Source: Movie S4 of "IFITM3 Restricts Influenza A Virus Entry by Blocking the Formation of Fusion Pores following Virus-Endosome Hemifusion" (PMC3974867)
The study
The authors follow single virus particles in live cells, and measure virus-cell fusion in bulk, to find which step of influenza entry is affected by the interferon-induced membrane protein IFITM3.

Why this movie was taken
It is the control case, an A549 human lung epithelial cell transduced with empty vector (no added IFITM3). The particles are HIV-1-based pseudoviruses carrying influenza (WSN) HA and NA. Green is YFP-Vpr, a viral core marker used as the tracking reference. Red is mCherry from Gag-iCherry, a viral content marker that reports whether content is retained or released. Particles were bound in the cold and entry was started by warming to 37°C. Single panel, confocal; three Z-planes about 2 µm apart every 7-8 s. The printed clock gives time after warming, 0 to about 26 min. The scale bar appears to read 10.20 µm. A white arrowhead is drawn in the first frame; the caption does not explain it, but it probably marks the tracked particle.

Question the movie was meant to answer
What happens to the red and green signals of a single pseudovirus over time in this cell?

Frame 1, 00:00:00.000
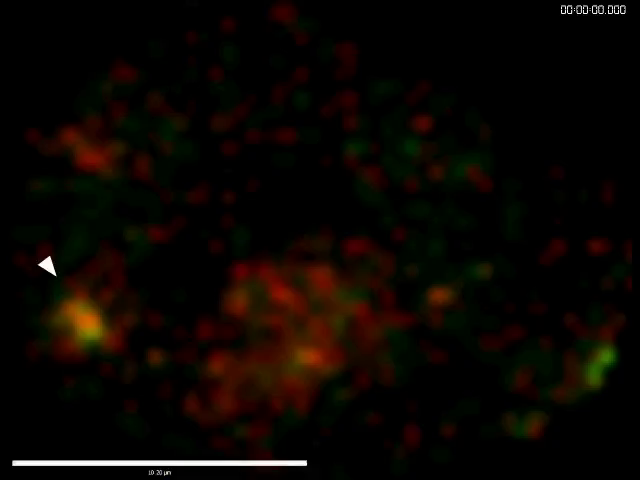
The system is one A549 lung epithelial cell taking up pseudoviruses that enter as influenza does. WSN HA on the particle binds sialylated surface receptors, the cell endocytoses the particle, and endosomes carry it inward as their proton pumps acidify the lumen. In influenza entry generally, low pH refolds HA, which merges the viral and endosomal membranes, first their outer leaflets (hemifusion) and then through a fusion pore. The particle's interior is an HIV core tagged with YFP-Vpr, plus mCherry, which in such particles is largely freed from Gag during maturation. A sufficiently wide pore should let mCherry escape into the cytosol while YFP-Vpr stays with the core; hemifusion alone should not. Without added IFITM3, this cell shows how entry proceeds at baseline.

At the start of warming, the particle beside the arrowhead still holds its content: mCherry and YFP-Vpr overlap in one bright spot near the cell's edge, as expected for a bound, unfused virion. Its breadth may mean more than one particle. The cell also has a large, patchy cluster in the mCherry channel, probably autofluorescent or endolysosomal material near the nucleus, which could obscure a particle arriving there. A YFP-rich spot at the opposite edge has little mCherry, but this early that more likely reflects uneven labelling than fusion.

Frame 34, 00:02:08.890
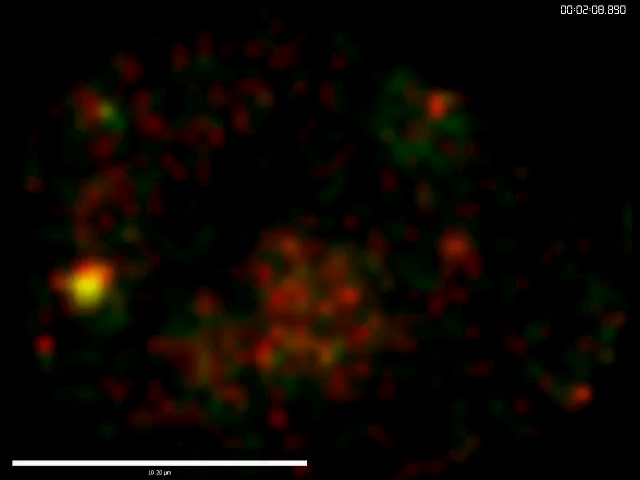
The marked particle has not released its content two minutes after warming: mCherry and YFP-Vpr stay together in one bright spot, which argues against a wide fusion pore having opened. It remains at the cell periphery and has drifted only about 1 µm along the edge, without a directed run toward the cell centre. Such slow, confined motion fits a virion still on the surface or in a newly formed endocytic vesicle in the actin-rich cortex, before microtubule transport. Neither marker reports uptake or pH, so these stages cannot be separated. The spot's shifting balance of the two signals, including mCherry at its margin now, probably reflects motion between exposures, noise or a neighbouring vesicle.

The spot at the opposite edge changed from YFP-rich to mCherry-rich within about 40 seconds, then dimmed. That makes the stable uneven labelling I suggested earlier less likely; noise, focus or more than one object fits better. The central mCherry-channel material persists and keeps rearranging, as clustered endolysosomes would.

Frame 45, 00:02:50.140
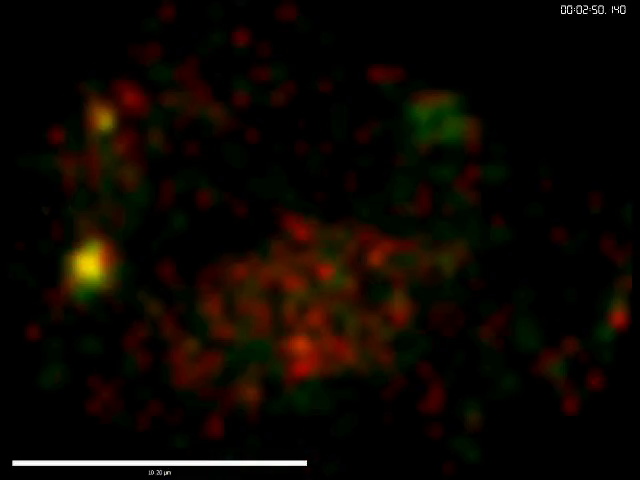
The marked virion still holds its content almost three minutes after warming. mCherry and YFP-Vpr stay bright and superimposed throughout the interval, so there is still no sign of a pore wide enough to empty it. It has shifted only about 0.7 µm along the cell edge in about 40 seconds, and the rest of the cell shifts roughly 0.3 µm the same way, so its own movement is smaller still. It is probably on the surface or in a vesicle held in the cortex. Early endosomes are in general only mildly acidic, so an internalised particle would probably not yet meet the pH that WSN HA needs. The mCherry fringe changes sides from one time point to the next, which favours motion between exposures or noise over content leaking out.

Two far-edge spots now need separate names. The first, beyond the central cluster, is faint and mostly mCherry at 2:50. A second, YFP-rich one lies about 10 µm from it, across a large signal-poor hollow that is probably the nucleus. It has been present as a haze since about 1:30, so it is a different object and not the first one turning YFP-rich again. Neither reports fusion. The central mCherry-channel material keeps reshaping without a clear trend.

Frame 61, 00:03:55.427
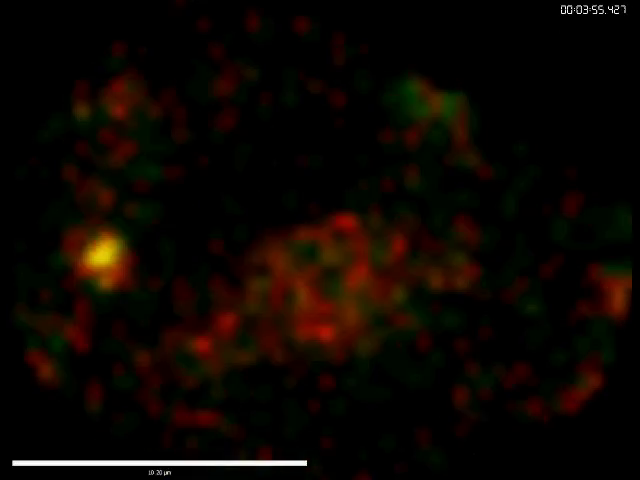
The marked virion is still intact almost four minutes after warming. YFP-Vpr and mCherry remain bright and superimposed; mCherry looked relatively stronger for a few time points midway, then the balance returned, so noise or motion between exposures explains it better than content escaping through a pore. Hemifusion cannot be excluded, because it would leave both markers in place. The particle made small back-and-forth steps with a net shift of only about 0.6 µm in 65 seconds, slightly inward. It is probably still at the surface or in a vesicle confined by cortical actin, not yet carried steadily along microtubules.

The second far-edge spot, across the hollow, brightened sharply in YFP-Vpr at about 2:58, then became dim and diffuse, while its mCherry varied. Loss of the YFP reference too points to movement out of focus rather than fusion, which should spare YFP-Vpr. The first far-edge spot, beyond the cluster, returns with both signals by 3:47. The central mCherry-channel material keeps rearranging, still well separated from the marked virion.

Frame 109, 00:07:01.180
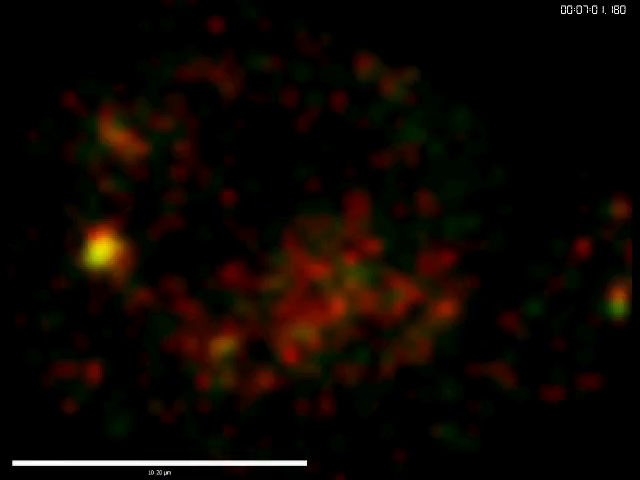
The marked virion remains unfused seven minutes after warming and is still held at the cell periphery. YFP-Vpr and mCherry stay bright and superimposed; mCherry looks stronger at about 4:20, but the balance recovers, so this is not lasting content loss. The particle jitters within roughly half a micrometre over three minutes, with almost no net displacement, less than the slow drift seen earlier. That strengthens the case for tethering, either to surface receptors or inside a vesicle caught in cortical actin. Motor-driven transport would typically cover this distance in seconds. The delay probably reflects slow uptake or waiting for acidification, but neither is measured here.

The central mCherry-channel material becomes looser and more spread out, consistent with endolysosomes repositioning, though a changing focal plane could contribute. The second far-edge spot, across the hollow, fades by about 4:30 and afterwards shows only faintly. The first, beyond the cluster, flickers between mCherry-rich and mixed signal and carries both markers again at 7:01, so neither gives a reliable fusion readout.

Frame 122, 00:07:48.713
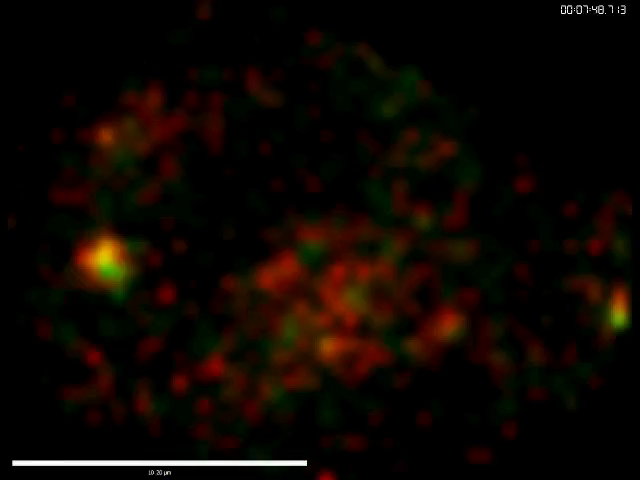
The marked virion still retains mCherry nearly eight minutes after warming, so no lasting content release has occurred, but at the last time point its two markers overlap less exactly. At 7:48 YFP-Vpr extends toward the cell interior and mCherry lies more on the outer side, with the peaks only about a quarter of a micrometre apart; eight seconds earlier they coincided. Fusion should weaken mCherry by letting it spread into the cytosol, not leave it bright beside the core. If the channels were exposed one after the other, a moving particle could produce this offset; two closely spaced particles, or noise, could do so too. The net shift is only about 0.3 µm, so the virion is probably still confined at the surface or in a cortical vesicle, with no clear directed transport yet.

The first far-edge spot, beyond the cluster, swings between YFP-rich at 7:09 and mCherry-stronger at 7:24 to 7:41, then shows both at 7:48, so it remains unreliable as a fusion readout. The central mCherry-channel material keeps reshuffling, with no sign that the marked virion has joined it.

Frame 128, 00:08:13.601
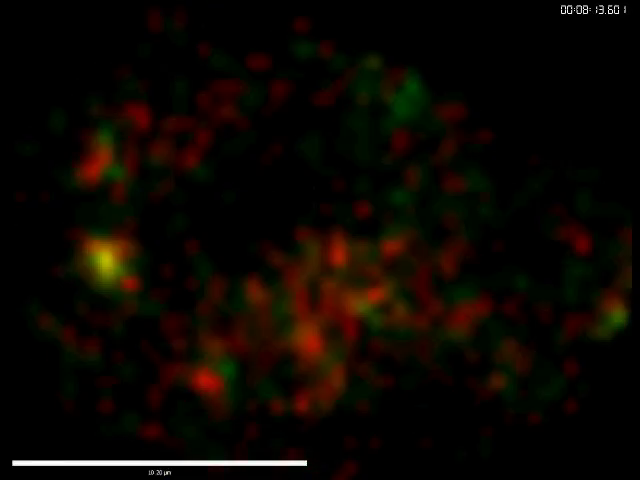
The marked virion brings its two markers back into register, so the offset in the previous note was transient. mCherry still sits toward the outer side at 7:56, but by 8:05 it again overlaps YFP-Vpr in one compact spot. This weakens the idea of two steadily separated particles and favours small movements between exposures or noise.

mCherry now looks somewhat weaker relative to YFP-Vpr, with a small mCherry speck beside the particle. However, the whole spot is also a little dimmer, and similar swings have reversed before, so this is not yet evidence of a fusion pore. Only a sustained mCherry loss with YFP-Vpr preserved would be. The virion has barely moved in 25 seconds, so it is probably still tethered at the surface or in a cortical vesicle.

The central mCherry-channel material becomes patchier, as moving endolysosomes or a focus change would make it, and remains separate from the virion. The first far-edge spot, beyond the cluster, dims in both channels, again fitting defocus better than fusion.

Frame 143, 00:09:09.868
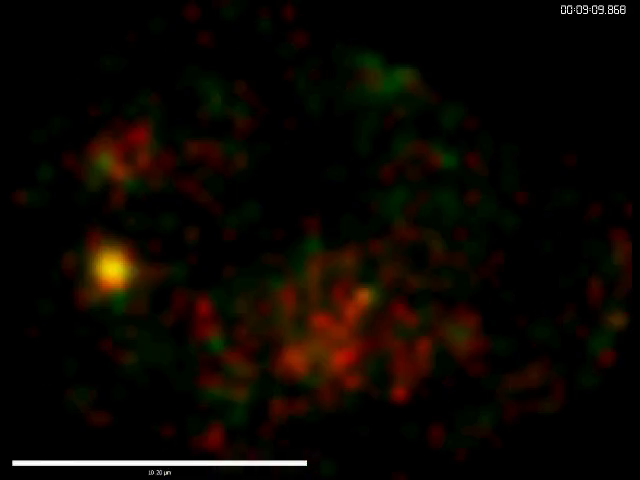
The marked virion still keeps its content nine minutes after warming, and the slight mCherry weakening in the previous note has reversed. mCherry is now strong again over YFP-Vpr, in a compact, round spot. Content lost through a wide pore would dilute into the cytosol and could not return, so that dip was probably noise, focus or motion between exposures. The neighbouring mCherry speck did not persist either, so it was not a stable second particle. Hemifusion, or a pore too narrow to pass mCherry, would still go unseen.

The virion has shifted only about 0.4 µm inward and along the edge in nearly a minute, within its earlier jitter. It is probably still confined at the surface or in a cortical vesicle, with no sustained microtubule-like run.

The central mCherry-channel material tightens and loosens without a trend and stays separate from the virion. The first far-edge spot, beyond the cluster, becomes mCherry-rich at about 8:29, then mixed, then fades in both channels. Meanwhile the second spot, across the hollow, regains a YFP-rich haze from about 8:29. Neither gives a fusion readout.

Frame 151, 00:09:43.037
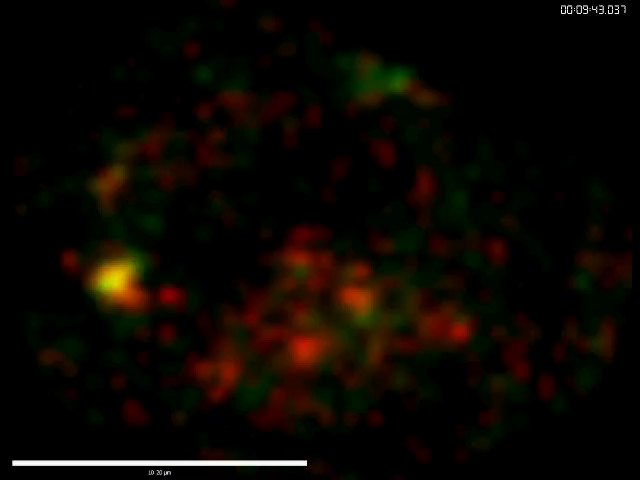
The marked virion still shows no lasting content release at 9:43, although the balance of its markers has tilted slightly toward YFP-Vpr. A diffuse mCherry halo appears on its inward side at 9:18 and is gone by 9:27, while the spot itself keeps its mCherry. YFP-Vpr then spreads inward at 9:34, and mCherry lies on the inward flank at 9:43. These offsets keep changing direction, which fits motion between exposures, noise or a passing vesicle better than a fusion pore.

The separate mCherry specks now lying between the virion and the central cluster are more likely small endolysosomes or background than escaped content, since freed mCherry should spread through the cytosol rather than stay in puncta. The virion has moved only about 0.4 µm, so it probably remains confined at the surface or in a cortical vesicle. The central material reshuffles without a trend, and weaker objects along the cell edge still fluctuate too much to report fusion.

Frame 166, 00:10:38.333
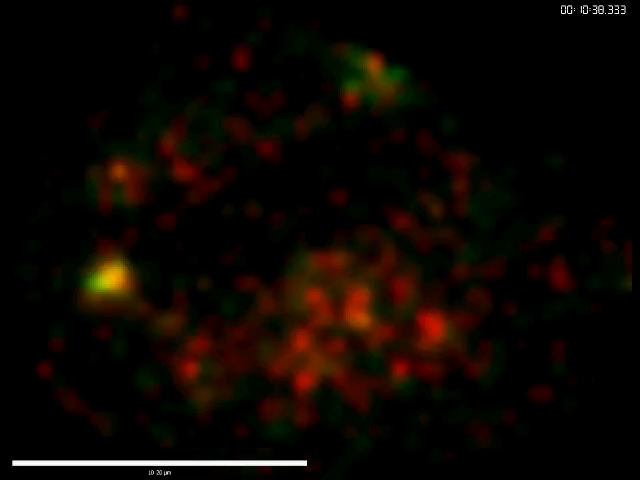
The marked virion still holds its content at 10:38, so no wide fusion pore has emptied it. mCherry is strong on one flank at 9:59, overlaps YFP-Vpr in a compact spot from about 10:15 to 10:23, then lies toward the cell interior with YFP-Vpr outward. This again reverses the slight YFP-Vpr tilt of the previous note, as motion between exposures or noise would. The final spot is a little dimmer, but mCherry is not selectively lost. With a net shift of only about 0.2 µm in 55 seconds, the virion is probably still tethered at the surface or in a cortical vesicle; a hemifused state would look the same.

The second far-edge spot, across the hollow, stays YFP-rich through most of the interval but regains mCherry patches at 10:38, so it still gives no clear fusion readout. The first, beyond the cluster, is no longer detectable in YFP-Vpr, as a particle leaving the focal planes would be. A weaker object along the edge near the virion also swings between mCherry-rich and mixed. The central mCherry-channel material reshuffles without joining the virion.

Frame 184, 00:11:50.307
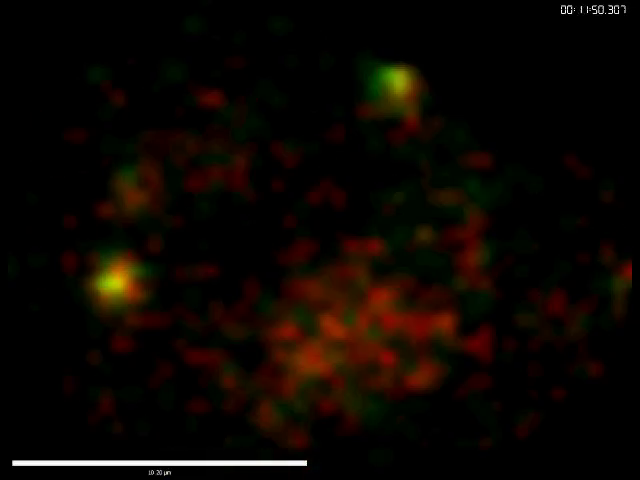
The marked virion still has not emptied its content almost twelve minutes after warming. mCherry stays superimposed on YFP-Vpr at every time point, strongly so until 11:34. At 11:50 the centre leans slightly toward YFP-Vpr, with mCherry along its inward flank, but equal or larger swings have reversed before, so one time point does not indicate a pore. The virion jitters in place, with a net shift of only about 0.3 µm in 72 seconds. It is probably still tethered at the surface or in a cortical vesicle; waiting for uptake or for enough acid to trigger HA would look alike here.

The second far-edge spot, across the hollow, is YFP-rich, nearly fades at 11:10, then returns and becomes compact and bright, with some mCherry, by 11:50. Recovery of both markers fits a particle moving back into focus with at least some content retained, rather than completed fusion. The central mCherry-channel material reshuffles without a trend and remains apart from the virion.

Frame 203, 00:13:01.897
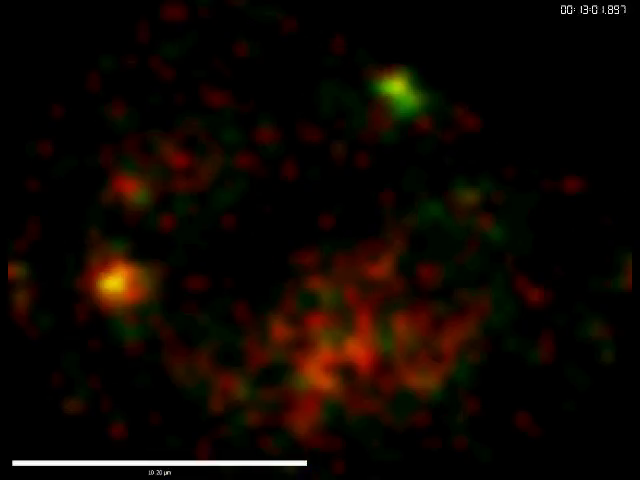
The marked virion still retains its content at 13:02. mCherry stays superimposed on YFP-Vpr throughout and looks relatively stronger by the end, so the slight YFP-Vpr lean at 11:50 was not the start of content release. A rise in mCherry is no fusion signal either; focus or noise probably accounts for it. With almost no net displacement in 72 seconds, the particle is probably still tethered at the surface or in a cortical vesicle.

The second far-edge spot, across the hollow, has become a steadier reference: YFP-Vpr stays bright and compact for the whole interval, so defocus no longer dominates. Its mCherry is about half the marked virion's or less, falls low at about 12:38 and 12:46, and overlaps YFP-Vpr again at 13:02. Low initial mCherry loading, an earlier unseen loss, or mCherry-channel background crossing an emptied core could each explain this, so it settles nothing about fusion there. The central mCherry-channel material reshuffles without a trend.

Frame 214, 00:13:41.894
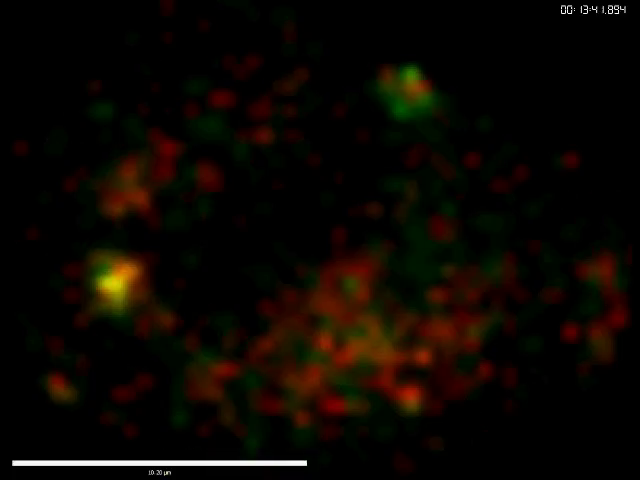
The marked virion still holds its content at 13:42, because mCherry remains superimposed on YFP-Vpr throughout. The balance falls back from its mCherry-rich value at 13:02 into its usual range and stays there, with mCherry sometimes strongest on one flank, so no decline has started. A wide pore would probably cause a sharper, lasting mCherry loss; slow leakage through a narrow pore would need a longer decline to recognise. The virion has not measurably moved in 40 seconds, so it is probably still tethered at the surface or in a cortical vesicle.

The second far-edge spot, across the hollow, has almost no mCherry at 13:18 while YFP-Vpr stays clear, then shows mCherry patches again by 13:33. These patches resemble the specks scattered through the cell, so they may be background rather than retained content. Its YFP-Vpr also loses about half its brightness by 13:42. It could be a core that lost content earlier and is now shedding Vpr, a poorly filled particle, or one leaving focus. The central mCherry-channel material only reshuffles.

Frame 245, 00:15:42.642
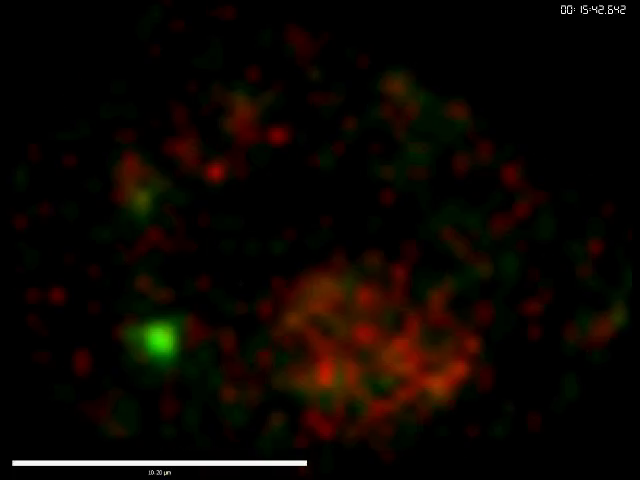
The marked virion fuses and releases its content between 15:18 and 15:26: mCherry drops from full strength to about a tenth within one eight-second step, while YFP-Vpr does not change. Low-pH-triggered HA probably opened a pore through which mCherry escaped and diluted below detection in the cytosol, leaving the core behind. Defocus should dim both markers, bleaching should be gradual, and no earlier swing came close. The loss holds at 15:34 and largely at 15:42, but longer persistence would make it firmer.

Release comes before movement. At 15:26 and 15:34 the emptied particle is still within about 0.1 µm of where it last held mCherry, so its identity through the loss is secure. Only then, between 15:34 and 15:42, does it shift about 2.3 µm inward and along the edge, at 0.28 µm/s or more, as motor-driven transport would allow. WSN HA's acid requirement implies that the compartment holding it at the confined site was already an acidified endosome, so the virion had been internalised by then, still apart from the central cluster.

The second far-edge spot fades in both channels, so it gives no fusion readout; Vpr shedding or defocus could explain its loss of YFP-Vpr.

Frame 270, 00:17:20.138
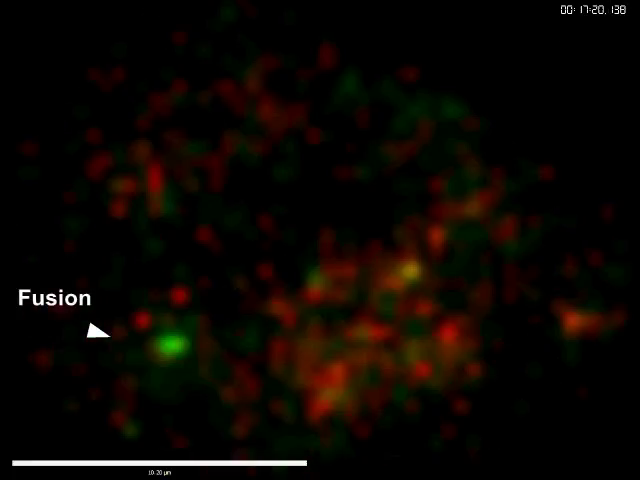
The marked virion's mCherry loss has lasted through 17:20, which gives the persistence the previous note required and makes content release through a fusion pore the best reading. YFP-Vpr stays a compact spot. mCherry returns briefly over its centre at 15:51, to a little under half its old level, and leaves weaker traces at 15:59 and about 16:39, but each is gone within one or two time points. Released protein should disperse, so these traces, like the puncta beside the core at 17:20, are probably small endolysosomes or background; similar spikes on fused particles elsewhere come from overlap with other particles or autofluorescence (PMC4625717). The authors' "Fusion" label, appearing by 15:59, agrees.

YFP-Vpr runs about a sixth brighter than before from 15:42 to 16:07, then falls by about a third by 17:00. In other pseudoviruses, YFP brightens at fusion because the cytosol is less acidic than the virion, then fades over minutes as Vpr leaves the core (PMC4625717). That may apply here, although focus changes could mimic both.

After its fast shift the core ends only about 0.5 µm away 97 seconds later, still outside the central cluster. It may remain near the fused endosome or be held in crowded cytoplasm. A spot with both signals is visible on the cluster's edge from about 16:31, possibly another unfused particle or autofluorescent material.

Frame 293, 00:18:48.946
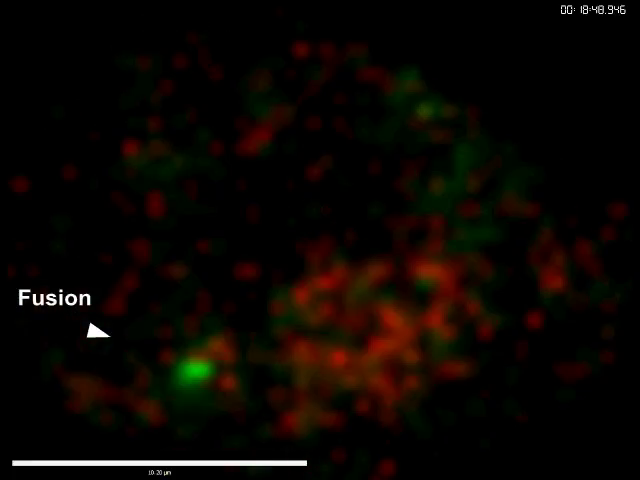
The marked virion's post-fusion state persists: its core keeps YFP-Vpr without regaining a stable mCherry signal through 18:48, about three and a half minutes after the content loss. Some mCherry overlaps at 17:36, but it does not last, and the patches beside the core at 18:48 lie mostly on its inward flank, so they are probably endolysosomes or background.

YFP-Vpr turns dim and diffuse between about 17:36 and 18:33, apart from a recovery at about 18:25, then is compact and bright again. Shed Vpr or bleaching would not recover, so focus changes explain these dips best. It does not regain the level seen just after fusion, however, so gradual Vpr shedding may be added to them.

The core shifts about 1.2 µm along the edge and inward in 89 seconds, with some steps of up to about 0.75 µm between time points, far larger than the jitter of the unfused virion. The core is clearly freer than before; it may be diffusing in crowded cytoplasm or still associated with a moving endosome.

The spot on the central cluster's edge swings to YFP-rich at 17:36 but shows both signals strongly at 18:33. That favours a second, unfused particle, though mCherry-channel material there could mimic retained content.

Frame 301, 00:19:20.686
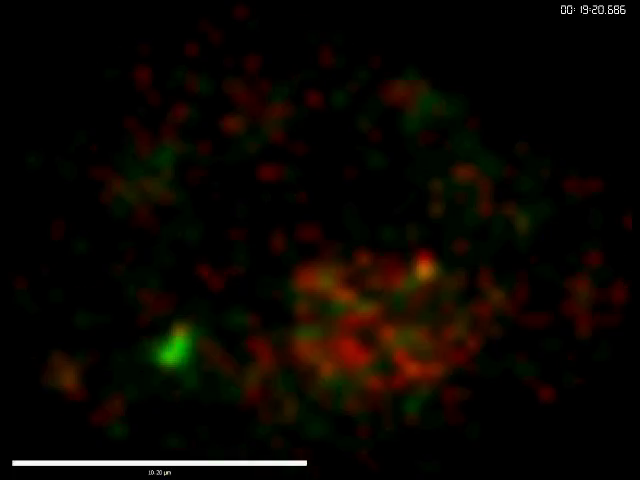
The fused core remains largely without its content at 19:20, four minutes after the loss. YFP-Vpr stays compact and bright, while a patch with both markers appears on the core's inward side at 18:56, is almost gone by 19:04, and a smaller one sits at its tip at 19:20. Released mCherry would not reassemble at the core, so these patches are probably endolysosomes or background brushing past. A second, unfused particle alongside is possible, but it should show more consistently.

The core moves back about 1 µm in 32 seconds, away from the central cluster and partly undoing its earlier inward shift. This reversal fits diffusion in crowded cytoplasm, or alternating motors on an attached endosome, better than steady transport toward the nucleus. YFP-Vpr follows the core but cannot show whether the endosome does.

The spot on the cluster's edge carries both signals again at 19:20, still consistent with an unfused particle, but not proof of one.

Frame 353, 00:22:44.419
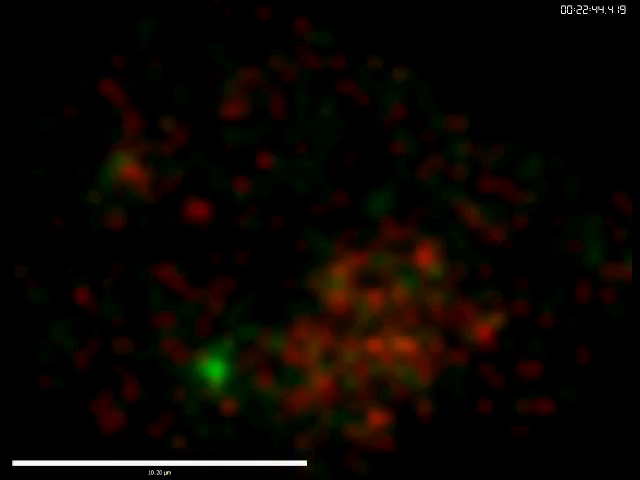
The fused core keeps behaving as an emptied particle: at 22:44, more than seven minutes after the loss, YFP-Vpr is still a compact spot, and the small double-labelled patch at its tip has gone. mCherry puncta still pass nearby, but none stays with the core, which supports reading them as endolysosomes or background. YFP-Vpr almost disappears around 21:22 to 21:31, then returns, as a core leaving and re-entering the focal planes would; its overall level remains below that before fusion, so some Vpr shedding or bleaching is also possible.

The core zigzags in steps of roughly 0.4-0.8 µm, with reversals near 20:25 and 22:04, and ends about 1.6 µm closer to the central cluster. Its net progress continues roughly along the same line as its earlier shifts. The cluster's near side also spreads toward it, so they are now about 2 µm apart. Movement back and forth within a narrow corridor fits intermittent motor pulling along a shared track, or diffusion in a narrow cytoplasmic channel; one steady run toward the cluster is not seen.

The spot on the cluster's edge carries both signals at 19:53 and 21:40 but is mostly mCherry by 22:44. Fusion would remove mCherry instead, so my unfused-particle reading is weaker, and cluster material more plausible.

